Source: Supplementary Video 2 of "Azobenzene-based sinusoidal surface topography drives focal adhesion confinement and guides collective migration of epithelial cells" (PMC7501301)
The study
The authors make smooth sinusoidal surface gratings with laser light on a thin film of an azobenzene molecular glass (DR1-glass), coat it with collagen I, and grow MDCK II dog kidney epithelial cells on it to test whether surface topography affects the behaviour of the growing cell sheet.

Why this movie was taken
To follow cell movement by particle image velocimetry (PIV) as seeded cells grow towards a confluent layer. Two phase contrast panels: left, 1 µm period topography; right, flat substrate. There is no fluorescent marker. The green marks drawn over the cells are most likely PIV velocity vectors; this, and the meaning of the few orange marks in a corner, is not stated. The methods say the pattern direction is always placed vertically in the images. The printed clock reads 60:00 in the last frame, probably hours:minutes after seeding. The paper gives 20 min between images for its migration experiments, perhaps also here. No scale bar is visible.

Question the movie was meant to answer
How do the speed and direction of cell movement compare over time between the patterned and the flat surface?

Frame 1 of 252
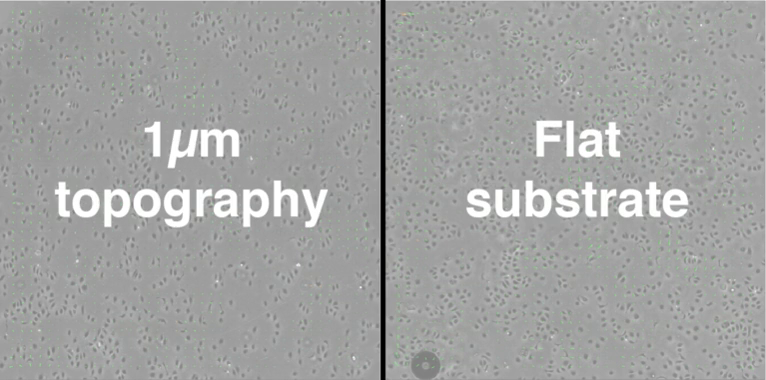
MDCK II cells are kidney tubule epithelial cells that grip collagen I through integrins, crawl by pushing out actin-driven lamellipodia and pulling with actomyosin, and join neighbours through E-cadherin junctions. As they divide and fill the surface, such cells normally pass from individual crawling to movement as a coupled sheet, then slow as crowding and maturing junctions hold them in place. The experiment asks whether 1 µm ridges, running vertically here, bias this movement. In other cells, grooves of this scale guide focal adhesions and actin bundles along their length, so the cells could travel along the pattern; tight cell–cell coupling might strengthen or override that cue.

At present both populations are attached but far from confluent: single cells and small groups, probably held by early contacts or recently divided, lie among wide stretches of bare substrate. The dark ovals are probably nuclei with the thick cell centres, since the thin spread margins give little phase contrast. Many ovals on the topography look elongated along the pattern, whereas those on the flat surface look rounder and more varied, which hints at early contact guidance. The flat side also seems more densely populated, so it may close sooner regardless of topography. The probable velocity vectors are short and patchy, showing no field-wide flow yet.

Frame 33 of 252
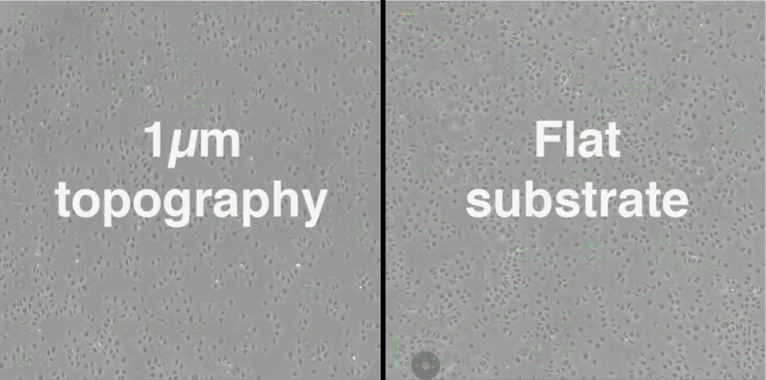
Neither cell population has visibly moved, divided or spread: every cell I can follow on the topography keeps the same position, shape and neighbours, and the flat side and the velocity vectors are equally unchanged. Crawling MDCK cells would not all hold still this exactly, so the movie is almost certainly holding its opening image behind the fading titles. This stretch therefore says nothing about motility, and the cells should not be read as paused.

The held image does call for caution about the early velocity map. On the topography, one cluster of stronger vectors lies largely over bare substrate between scattered cells, where PIV has little cell texture to track, so those vectors need not represent cell movement. The elongation of cells along the ridges remains only a hint of contact guidance until they are seen to travel along them.

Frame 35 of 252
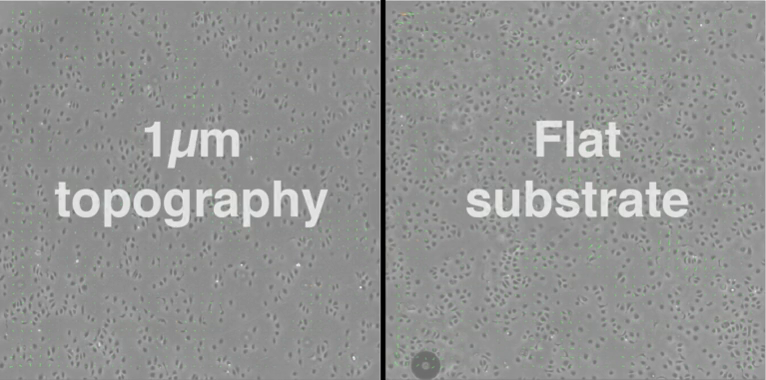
The cells on both surfaces are still shown at the same instant: on the topography, each cell and small cluster I can follow keeps its place, outline and neighbours, and the velocity vectors have not changed either. Only the titles are fading, so the opening image is still being held and no biological time has visibly passed. This adds nothing about speed or direction on either substrate.

As the lettering thins, the cells showing through it on the topography look as sparse, and many as elongated along the ridges, as those around them. The alignment hint therefore seems to apply across much of the field rather than to one patch, but it still describes cell shape and not migration.

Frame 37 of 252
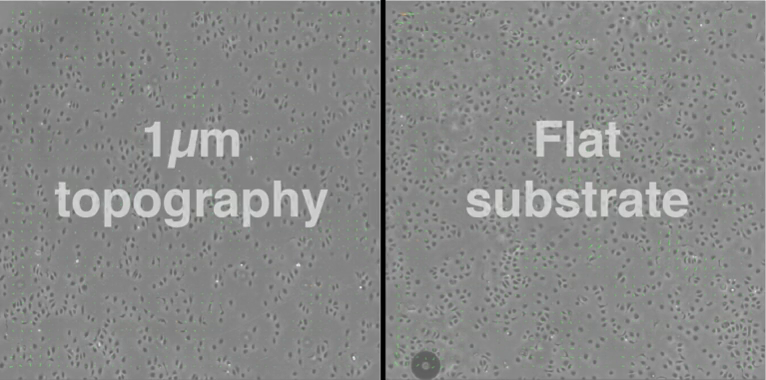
The cells on both surfaces are still held at the opening moment: through the fading titles, the same single cells, pairs and small groups on the topography keep their positions, outlines and gaps, and the flat side and velocity vectors are also unchanged. No crawling, division or spreading can be read from this interval, so it adds nothing to the comparison of speed or direction.

The still image does show that cells on the topography are already unevenly grouped, with small clusters and isolated cells separated by bare collagen-coated surface. Cells in a cluster can probably pull on one another through junctions, whereas isolated ones answer mainly to the substrate. Once time starts, the isolated cells should therefore give the cleaner test of whether the ridges steer movement.

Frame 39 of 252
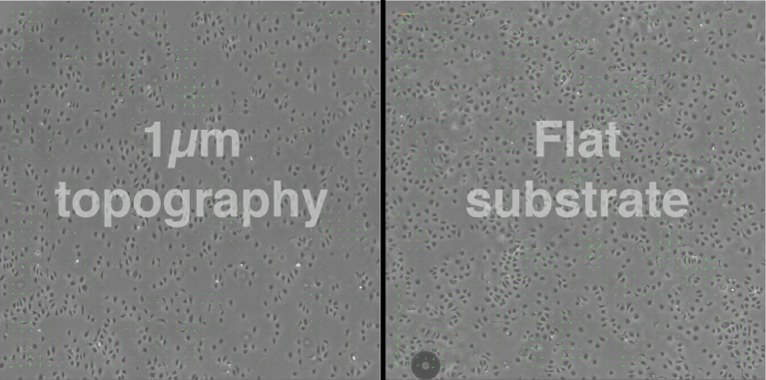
Neither population has visibly changed. On the topography, the loose clusters, pairs and isolated cells keep the same outlines, spacing and bare gaps, and the flat side and the main groups of velocity vectors also match the previous view. Only the titles are fading, so this is still the held opening image. It says nothing about whether the ridges alter the speed or direction of MDCK movement, and the stillness should not be read as strong adhesion or contact inhibition.

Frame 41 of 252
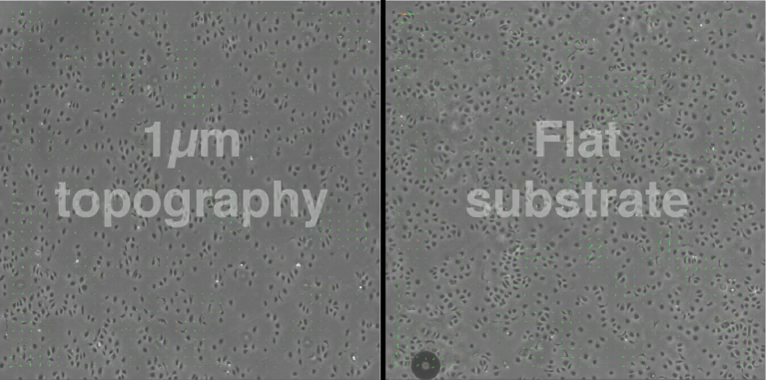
The MDCK cells on both surfaces have not visibly moved, divided or spread. On the topography, the ring-like group, the short chains of cells and the isolated cells between them keep the same outlines and gaps, and the flat side and the velocity vectors match too. The opening image is still being held while the titles fade, so this interval gives no measure of speed or direction on either substrate.

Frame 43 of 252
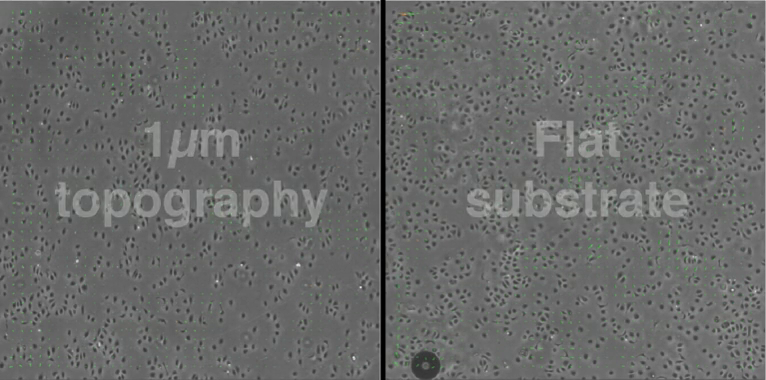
The MDCK cells on both surfaces still show no movement, division or spreading. On the topography, the same pairs, chains and isolated cells keep their outlines and gaps, and the flat side and the velocity vectors match the previous view. The opening image is still being held while the titles fade, so the interval says nothing about speed or direction.

The held image does offer one possible source for the strongest vectors on the topography. They surround two short, dark cell bodies lying close together across the ridges, unlike their mostly ridge-aligned neighbours. These could be daughters of a recent division, since dividing epithelial cells round up, loosen their grip on the substrate and then respread, which can give a brief local displacement without migration. One still image cannot confirm this, and poor tracking over the bare surface around them remains an alternative.

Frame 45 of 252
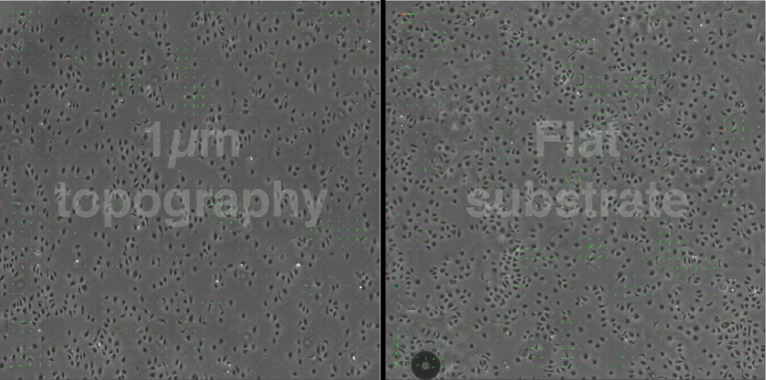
The MDCK cells on both surfaces have not visibly moved, divided or respread. On the topography, the ring-like group, the short chains and the isolated cells keep the same outlines and gaps, and the flat side and the velocity vectors also match the previous view. Only the titles are fading over the held opening image, so no biological time has visibly passed and nothing can be said about speed or direction on either substrate.

The possible daughter pair among the strongest vectors on the topography has neither separated nor flattened, but a held image cannot test the division idea, so it remains a guess.

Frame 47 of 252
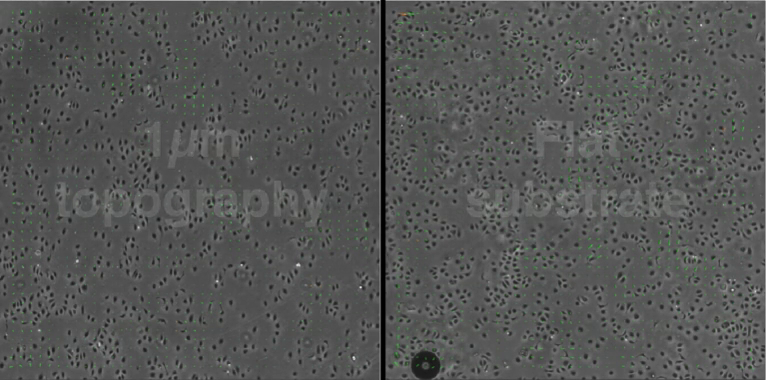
The MDCK cells on both surfaces still show no movement, division or spreading. On the topography, the same single cells, pairs and short chains keep their outlines and gaps, the possible daughter pair has neither separated nor turned along the ridges, and the flat side and the velocity vectors match the previous view. Only the titles are fading over the held opening image, so this interval gives no speed or direction for either substrate.

With the lettering nearly gone, the cells beneath it on the flat side look about as crowded as those around them, which supports the earlier impression that this population starts denser. That matters for the comparison to come: closer neighbours probably meet and form junctions sooner, so a difference in speed between the two sides could reflect cell density as well as the ridges.

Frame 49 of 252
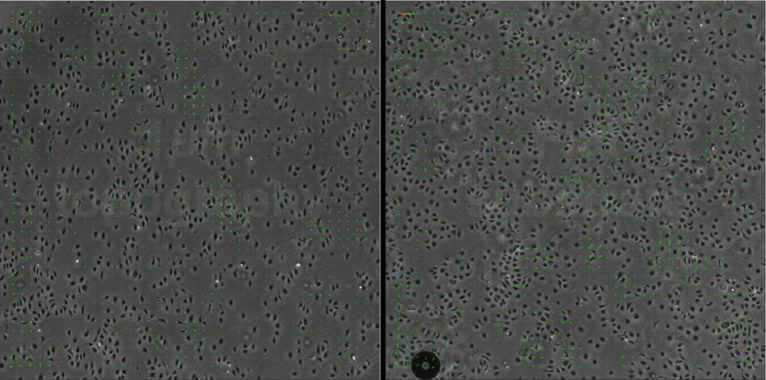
The MDCK cells on both surfaces have still not visibly moved, divided or spread. On the topography, the ring-like group, the short chains and the isolated cells keep the same outlines and gaps, and the flat side and the velocity vectors also match the previous view. The opening image is still being held while the last of the titles fades, so this interval gives no speed or direction for either substrate.

One cell near the middle of the topography carries a thin process running roughly along the ridges. It could be a protrusion guided by them or a tail that has not yet released its adhesions behind a moving cell body. Only seeing which end advances could separate these, and a single cell is weak evidence for guidance either way.

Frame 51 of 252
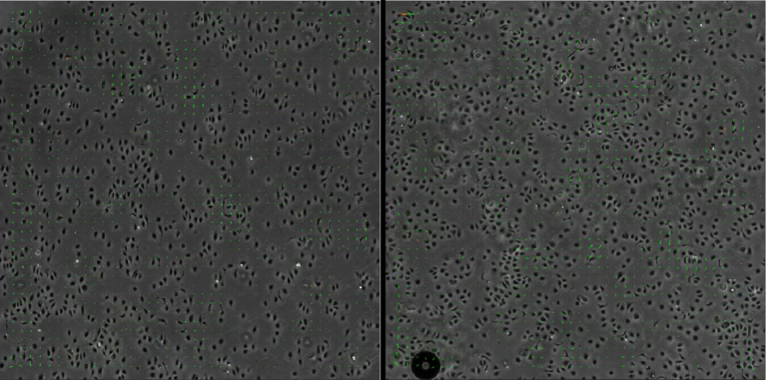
The MDCK cells on both surfaces have still not visibly moved, divided or spread. On the topography, the possible daughter pair, the ring-like group and the isolated cells between them keep the same outlines and gaps, and the flat side and the velocity vectors also match the previous view. The titles have now cleared, but the cells are still at the opening moment, so this interval gives no speed or direction for either substrate.

With the whole field unobscured, this is the clean starting state: a sparser population on the ridges, many of its cells elongated along them, and a denser, more randomly oriented one on the flat surface. Both still have bare collagen-coated surface to crawl into, so crowding probably does not yet limit most cells.

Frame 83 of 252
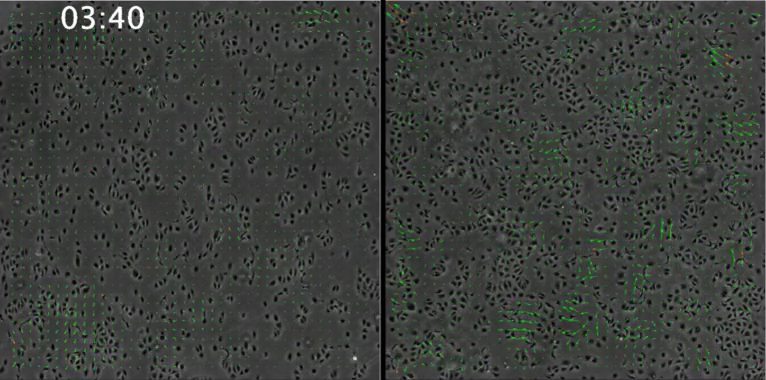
The MDCK cells on both surfaces are now crawling and regrouping: the held opening image has given way to running time, and the clock advances 20 min per frame. On the flat side, evenly scattered cells draw into tighter islands over 3 h 40 min, many lying side by side as elongated bodies, while clear gaps persist between islands. Lamellipodial crawling probably brings neighbours into contact, and new E-cadherin junctions under actomyosin tension then hold them together; division may add cells, but I cannot confirm it here.

The flat side's velocity vectors lengthen into separate patches pointing different ways, so movement is local and uncoordinated. Several strong patches lie over bare gaps, where tracking is unreliable. On the topography, cells remain sparser, many stay elongated along the ridges, and most vectors are short. The cells themselves nevertheless already favour the pattern: of those that shift clearly, about two-thirds move within 30° of the ridges, against about a third on the flat surface, as expected without a preference. Guidance therefore acts on travel as well as shape while cells are still mostly single. Followed one by one, cells on the ridges cover only about 10–20% less distance than those on flat, so the weaker-looking flow there owes much to sparse cells.

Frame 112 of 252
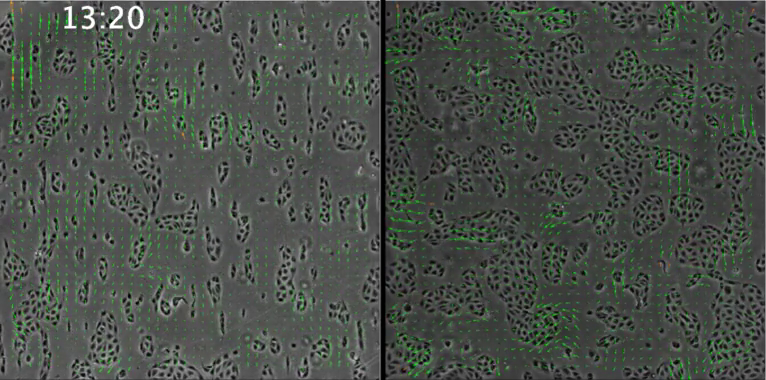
The MDCK cells on both surfaces pass from loose neighbours to cohesive islands over these 9 h 40 min, most clearly after about 7 h. Single cells become scarcer, and the groups gain smooth outlines and wide clear gaps, probably as E-cadherin junctions mature and actomyosin tension at the margins draws each island tight. Division may enlarge them too, but merging is what I can follow: on the flat side, neighbouring clusters join into broad, branching islands with no shared axis.

On the topography, many small islands and chains stretch along the ridges, and from about 8 h the longer vectors there run mostly vertically, whereas flat-side patches point in varied directions. The guided travel of single cells thus carries over to groups, although some vertical vectors cross bare substrate, where tracking along the grating may be unreliable. Cell bodies meanwhile align less strictly: the share of elongated cells lying within 30° of the ridges falls from about three-quarters to under two-thirds, and several larger islands are nearly round. Cohesion probably competes with contact guidance as groups grow; in carcinoma lines on aligned patterns, too, clustered cells follow the cue less than single ones (PMC5394287).

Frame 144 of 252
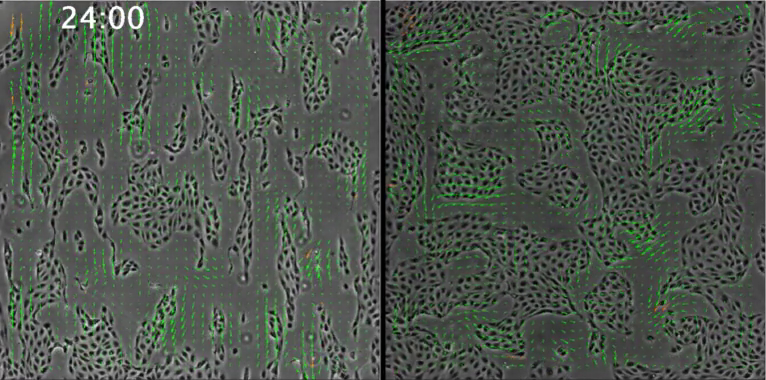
The ridges now steer whole groups of cells as well as single ones. Over these 10 h 40 min, islands on the topography stretch into vertical strands with tapered ends, and many link end to end. One small island travels along the ridges from about 15 h, slants across them at the end and joins the large round island by about 20 h. Long vertical vectors sit on its cells, so the guided travel of groups does not rest on vectors over bare substrate. Adhesions and actin bundles aligned with the ridges probably favour protrusion at the island ends, while junctions pull followers along. The round island loses its smooth outline and draws out a tail, so roundness was not a stable state, yet a broad central group still spans many ridges.

On the flat surface, islands expand in all directions and fuse into a branching sheet, narrowing the gaps. Its vectors form patches pointing different ways, suggesting local collective movement without a shared axis. Cells travel about as far per hour on the two surfaces, so the ridges redirect movement here more than they change its speed. Cell numbers rise on both sides, probably through division, but the flat side's denser start still confounds its faster closure.

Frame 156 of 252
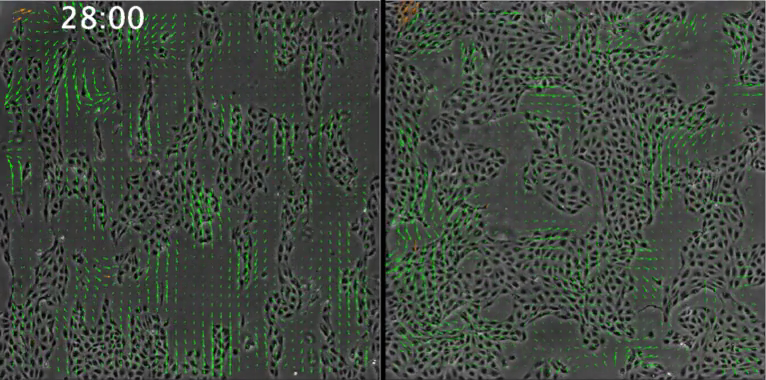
Islands on the ridges now join sideways as well as end to end. Over these 4 h the broad central group gains connections to strands on its flank, making a network that crosses many ridges, although long clear corridors still run along the pattern. The ridges probably set the direction of protrusion and travel, while junctions formed when strands drift into contact hold neighbours together across it. Guided travel itself continues: one small island near the edge facing the flat panel moves steadily along the ridges, with long vertical vectors on its cells, and its thin strand becomes more compact as it meets the neighbouring strand. Shape and direction of travel are therefore partly separate.

On the flat surface, the left-hand island fuses with its neighbouring sheet and the two central islands link up, yet the large central gap does not narrow. This tempers the earlier picture of expansion in all directions: cells also stream within the sheet, turning past a small persistent gap, so local flow need not mean closure. Vectors over bare gaps remain unreliable on both sides.

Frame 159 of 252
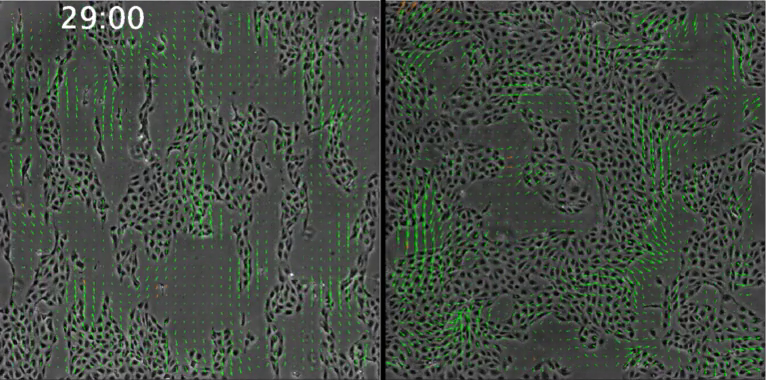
Over this hour the flat sheet reorganises its flow more than its shape. Beside the gap on the side away from the patterned panel, cells move as a column whose vectors become longer and more parallel, and its leading end turns obliquely into the gap, covering about a quarter of the bare surface there. Another stream strengthens along the edge nearest the patterned panel. Cell–cell junctions probably transmit pulling forces through these streams, giving local alignment without a shared axis. The large central gap stays open, so fast flow still need not mean closure.

On the ridges, strands and corridors largely keep their layout. One thin strand above the central group narrows and nearly meets it end to end, while a downward lobe of that group shortens slightly toward the main body. Movement thus runs along the pattern but can go either way, as expected if ridges set an axis and not a direction. The strong vectors near the upper corner change from swirling to vertical and then fade within the hour, largely between strands, so they are weak evidence of migration.

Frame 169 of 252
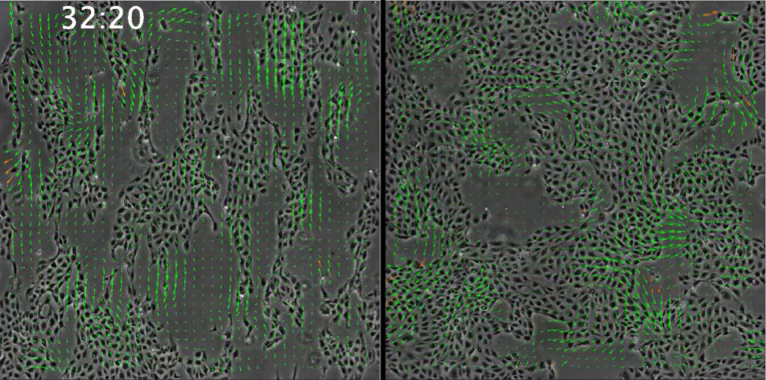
The flat sheet now turns its flow into local closure. The column beside the gap on the side away from the patterned panel changes course: from about 30:40 its vectors swing from along that gap to across it, and cells pour in. By 32:20 they have covered roughly half of what was bare at 29:00, mostly where the stream enters, leaving a broad pocket. Leading cells probably crawl into free collagen while junctions pull followers behind them. The large central gap meanwhile widens slightly, so closure depends on where streams happen to point, and cells leaving one margin may open another.

On the ridges, the thin strand that nearly met the central group now joins it; its cells gather at the contact and its far half thins, suggesting they are pulled or crawl along the ridges. Beside it, an island spreads up its flank and takes in a short strand, while the central group's lower edge draws up into a notch between tapered horns. Contact thus spreads cells across the pattern, but free ends still follow it. The brief sideways vectors over bare gaps at 31:40 are poor evidence of migration.

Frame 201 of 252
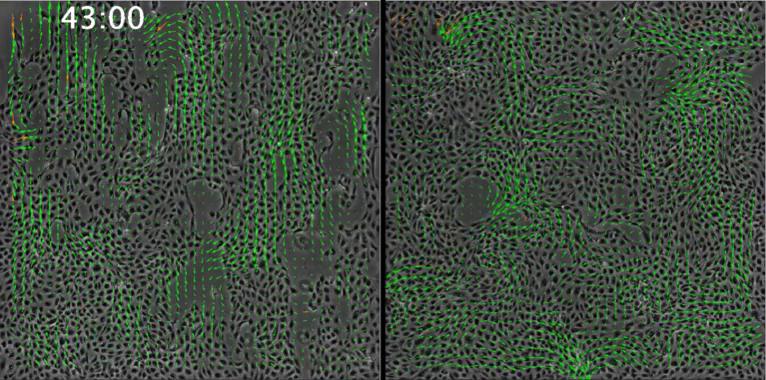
Both populations merge into nearly continuous sheets over these 10 h 40 min, bare surface falling from about 27% to 7% on the ridges and from about 13% to 1% on flat. They still move, and cells travel about equally far on both, so confluence has not jammed them. On the ridges, strands widen and join sideways, breaking the long corridors into isolated pockets. Long vertical vectors now run through continuous cells, notably in a broad stream beside the central pocket, so the ridges still set an axis once free ends have mostly gone. Cell–cell coupling probably spreads that bias through the sheet. Many cells look less elongated as the sheet packs, so shape is no longer a good guide to travel.

On the flat surface, streams lengthen and turn together without one shared axis. The large central gap finally closes in, mainly after 36:00, to a small round hole; an actomyosin cable may smooth its rim, alongside crawling. The far-side pocket stays broad until about 36:00 and fills by about 41:20.

With coverage now more alike, starting density less readily explains the difference in direction.

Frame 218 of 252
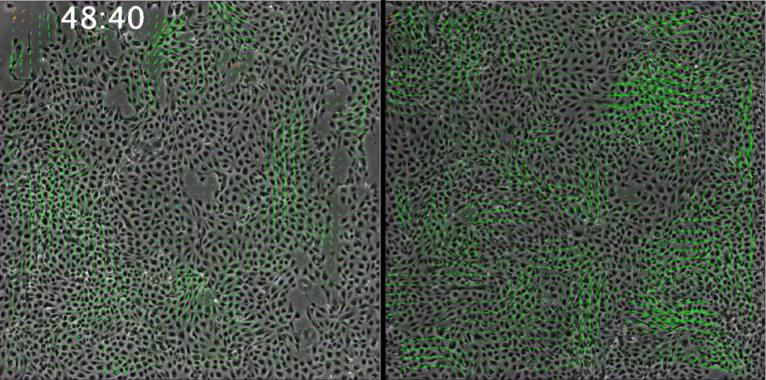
The sheet on the ridges begins to quieten slightly while the flat sheet keeps its pace. Over these 5 h 40 min, long vertical vectors on the topography shrink to two weaker streams flanking the central pocket. The streams run along the pattern in opposite directions, so neighbouring parts of one coupled sheet slide past each other, as an axis without a preferred direction allows. Cells fill the broad gap below that pocket by about 47:00 and most of the side corridors, and the pocket itself loses more than half its area. Crowding and maturing junctions and adhesions probably raise resistance to movement. The slowing is modest, roughly 5–15% whether cells or patches of sheet are followed, so the shortened vectors somewhat exaggerate it. The flat sheet has fewer gaps yet does not slow, so coverage alone cannot explain even this small difference; the ridges may add restraint.

On the flat surface, the round hole closes, mostly between 44:00 and 46:00. Crosswise flow peaks there, then fades, as if local release of the free edge drove it. Elsewhere, a curved stream abuts quieter cells, then spreads into a broader crosswise band, suggesting that junctions recruit neighbours into coordinated motion even without open space ahead.

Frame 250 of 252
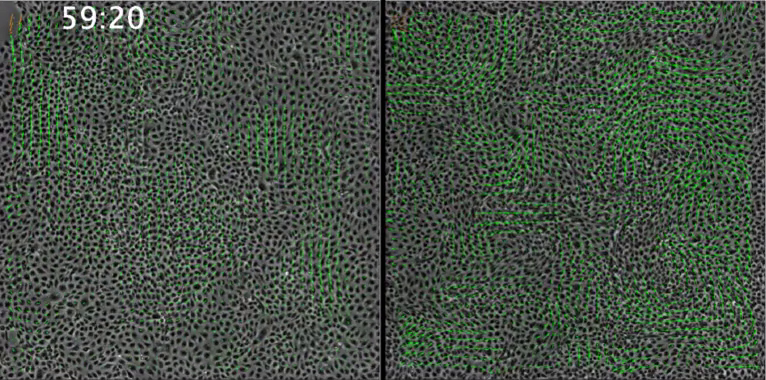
Both sheets are now essentially confluent, and the one on the ridges passes through a lull. Its cells move least from about 50:00 to 53:20, before and during the filling of the central pocket between 52:20 and 54:00, then speed up again from 54:00. Nearly all the side corridors are gone by 55:40, leaving a small gap in one corner. Since movement rises once space has gone, the sheet is slowed but not jammed. The stream on the side away from the flat panel keeps travelling one way along the pattern and becomes the main one, while its opposite on the other side weakens. Cells between them also move obliquely and feed into the main stream, so the ridge axis still biases movement but holds it less strictly than when strands had free edges, perhaps because neighbours' pulling now competes with basal adhesions.

On the flat surface, the crosswise band bends around quieter cells by 54:00, forms a swirl by 55:40, then opens into a broad arc. In other confluent MDCK sheets, junctional pulling and aligned crawling produce such swirls; no comparable closed one appears on the ridges. Cells pack to nearly the same density on both sides, yet those on the ridges cover about a fifth to a quarter less distance, so crowding alone poorly explains their slower movement.

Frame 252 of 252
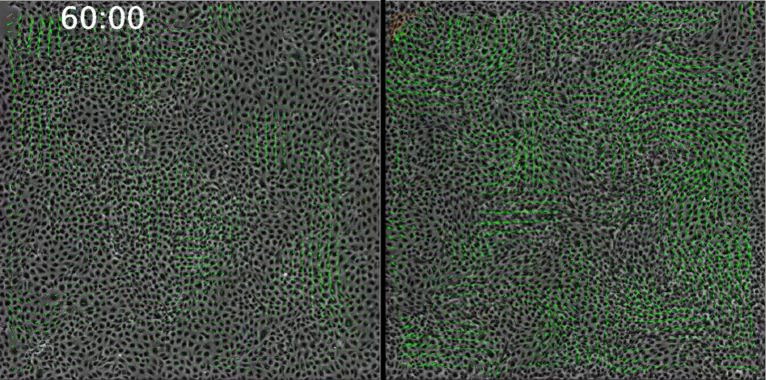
The flat sheet is still redirecting its flow at confluence, while the ridge sheet mostly keeps to its axis. On the flat surface, a curl of cells below the broad arc loosens within 40 min: its upper side swings from crosswise to steeper vectors that line up with the arc, while crosswise flow persists beneath. The cells hardly change neighbours, so junctions are probably shifting the balance of pulling forces faster than the tissue rearranges.

On the ridges, the stream along the outer side weakens, leaving its longest vectors near the corner gap, and the streams on the opposite side fade more gently. The longest vectors still run along the pattern, but a small patch in the middle of the sheet points across it, so the axis is a strong bias and not a rule. The ridges thus favour one axis from single cells to confluence, with somewhat weaker late movement than on flat, perhaps because grating-aligned adhesions resist crosswise motion. With packing now nearly equal, starting density is a weaker explanation, but one field per surface keeps the speed difference provisional.

